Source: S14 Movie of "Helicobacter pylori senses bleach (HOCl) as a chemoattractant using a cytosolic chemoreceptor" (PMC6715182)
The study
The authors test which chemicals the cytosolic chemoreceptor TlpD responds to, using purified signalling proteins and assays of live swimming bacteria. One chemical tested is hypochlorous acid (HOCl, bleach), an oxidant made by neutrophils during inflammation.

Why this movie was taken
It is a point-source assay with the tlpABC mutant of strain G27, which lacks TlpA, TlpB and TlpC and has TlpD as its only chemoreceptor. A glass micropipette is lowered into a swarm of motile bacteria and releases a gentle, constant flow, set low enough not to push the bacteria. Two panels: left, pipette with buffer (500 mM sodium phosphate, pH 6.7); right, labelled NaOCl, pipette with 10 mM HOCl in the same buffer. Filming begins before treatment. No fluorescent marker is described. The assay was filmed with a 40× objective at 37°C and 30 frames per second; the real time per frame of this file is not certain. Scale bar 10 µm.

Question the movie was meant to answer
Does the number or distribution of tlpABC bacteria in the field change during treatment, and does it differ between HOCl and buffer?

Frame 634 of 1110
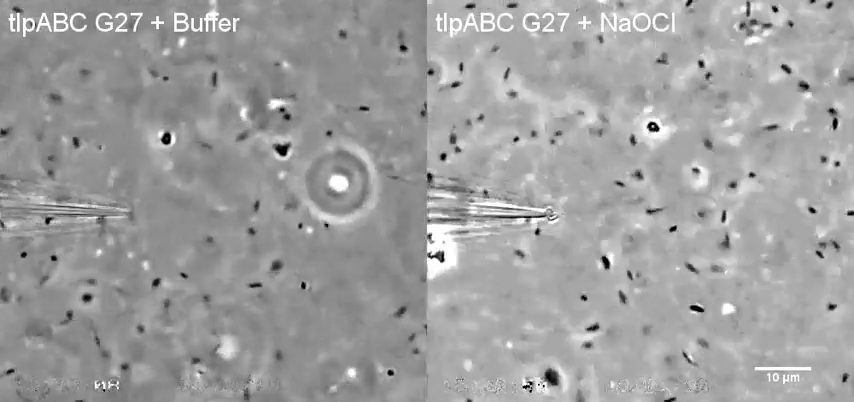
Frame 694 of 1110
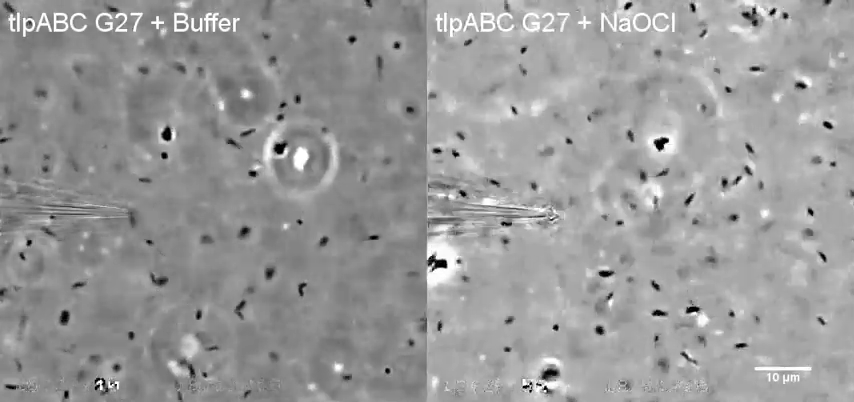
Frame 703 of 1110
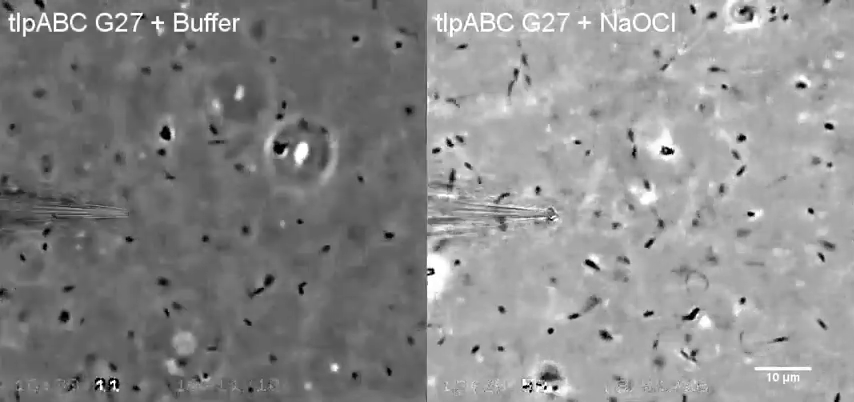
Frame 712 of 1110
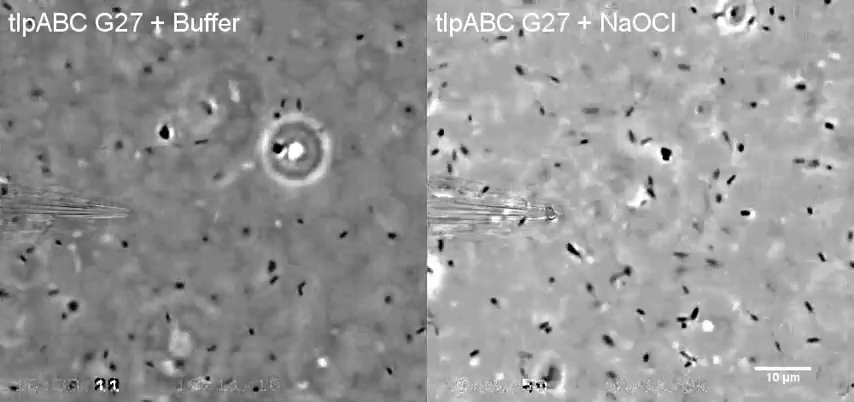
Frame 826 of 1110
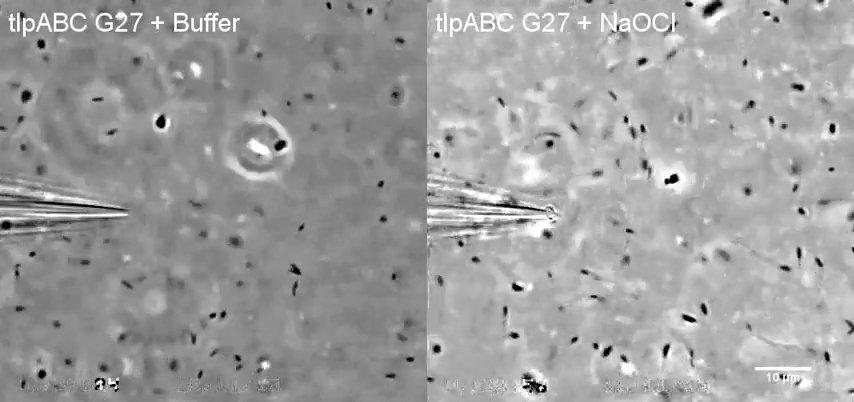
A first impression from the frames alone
One unusually thick, haloed cell appears to idle, run straight to the HOCl outlet, leave, and perhaps return. Seen: a body thicker and more strongly haloed than its neighbours shifts only about 2 µm between frames 633 and 694. It then travels about 12-13 µm nearly straight to the tip between frames 696 and 728, at a steady 11-14 µm/s if the file runs at 30 frames per second. A similar body is at the tip at frame 760, 8-10 µm or more off one flank at frames 791-854, and one is at the tip again at frame 886. That last step would need about 11 µm/s, close to the first run. Inference: a single large cell, perhaps predivisional or a doublet, may have switched from idle to swimming and made repeated excursions to the source. Earlier notes treated the contacts as separate visits. If one cell made several of them, the number of independent visitors is smaller, but its behaviour is a direct single-cell record of returning to an oxidant. The sampled views do not prove identity.

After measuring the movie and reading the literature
One large bacterium leaves bleach outlet and returns
One large Helicobacter cell was followed leaving a bleach-releasing pipette tip, slowing and spinning about 12-16 µm away, and swimming straight back, but with one cell this cannot be told from an ordinary chance return.

The tests that could have made this a story about returning to an oxidant did not do so. Runs starting after a slow phase were aimed within 10 degrees of the outlet in 4 of 31 cases with HOCl and 3 of 25 with buffer, and cells without chemotaxis came back to their starting point about as often (4 of 48 cheA tracks against 3 of 37 here). A matched count of large cells returning to the buffer outlet could not be made: only two long tracks touched it.

What is real is one cell's journey. Playback is in real time. A body larger than most moved slowly and wobbled for about 5 s, then swam 13.0 µm at 13.0 µm/s almost straight to the outlet. A dark end-on spot then sat at the tip. A thinner, fainter visitor arrived, glare hid the spot for three sampled frames, and a body matching the first in size and darkness slid out. I put identity across this gap at about 85%.

From there the record is continuous. The cell left at about 7-8 µm/s, faster than slow objects nearby, slowed 12-16 µm away, turned 593 degrees in 1.4 s, and swam 13.3 µm back at 11.1 µm/s. It passed the outlet without stopping and went out of focus. So the contacts at 760 and 886 are one cell, not two visitors. This rests on a seeded track and on viewing; the automatic linker broke or merged the earlier parts.

One of three long tracks touching this outlet looped back, against none of six at six other outlets. That is too few to compare, and 4% of control positions had chance loops. Headings towards the outlet were biased in tlpABC and wild type with HOCl and not clearly in tlpD or cheA, but HOCl and buffer overlap within each strain.

The simplest reading is Helicobacter's known run-reverse-reorient swimming, with attraction possible but undemonstrated for this cell. A predivisional cell or doublet could spin like this, yet no septum or flagella are visible, its first slow phase was not a steady spin, and sustained spins are too rare to study: five windows of 2073, two of them overlapping windows of this cell.

The source paper already says bacteria at the HOCl source leave and return without apparent change in motility; its figures show pooled traces and counts. What is added is one measured example and a caution that tip contacts are not independent visitors.

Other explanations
(1) Chance return with no chemotaxis: not excluded, about 50%; cheA tracks return to their start at a similar rate (4 of 48). 
(2) Different cells at 728, 760 and 886: excluded for 760 to 886; about 15% for 728 to 760. 
(3) Debris or drift: excluded for the runs (11-13 µm/s against 0.2-2.7 µm/s); slow phase 1 may be partly drift. 
(4) Outflow pushing it away: about 10%; it left sideways and later swam back. No flow was measured. 
(5) HOCl stunning: about 5%; it idled before contact too and ran at 11 µm/s after it. 
(6) Predivisional cell or doublet with flagella at both poles: about 15%; large and spinning, but no septum or flagella are resolved.

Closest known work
Nearest: PMC6715182 (opened, passages): same movie, already states that bacteria leave and return at the HOCl source. Left as new: one measured example with distances, speeds and a spin, n = 1. 
PMC10058440 (opened, passages): Helicobacter run-reverse-reorient, with an unbundled tumbling or reorienting state; covers slow turning followed by a run. 
PMC7834020 (opened, passages): H. pylori faster pusher and slower puller modes; resembles slower departure and faster runs, but polarity is not resolved here. 
PMC5245789 (opened, passages): same micropipette assay, flow chosen not to move bacteria; no single-cell return in the passages read. 
PMC6158295 (opened, passages): bipolar H. suis, slow modes when bundles oppose; different species. 
PMC9325389 (abstract only): motile Salmonella doublets search differently.

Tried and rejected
First detection script returned nothing, replaced in a check. Slow-motion playback rejected. Debris or drift rejected for the runs. Emerging cell being the thin visitor judged unlikely. A cell swap within slow phase 1 not seen. Trapping at the tip rejected for the second visit. Claim of specially accurate aim dropped, as was independent confirmation by the linker. The tip-spot baseline is noisy: 39% of frames outside 711-911 have 10 or more dark px, so the spot alone does not prove identity. cheA movie has another pixel scale, so its counts are only roughly comparable. Not run: a matched comparison of returns by large cells at the buffer tip, because too few long tracks touch it (2).

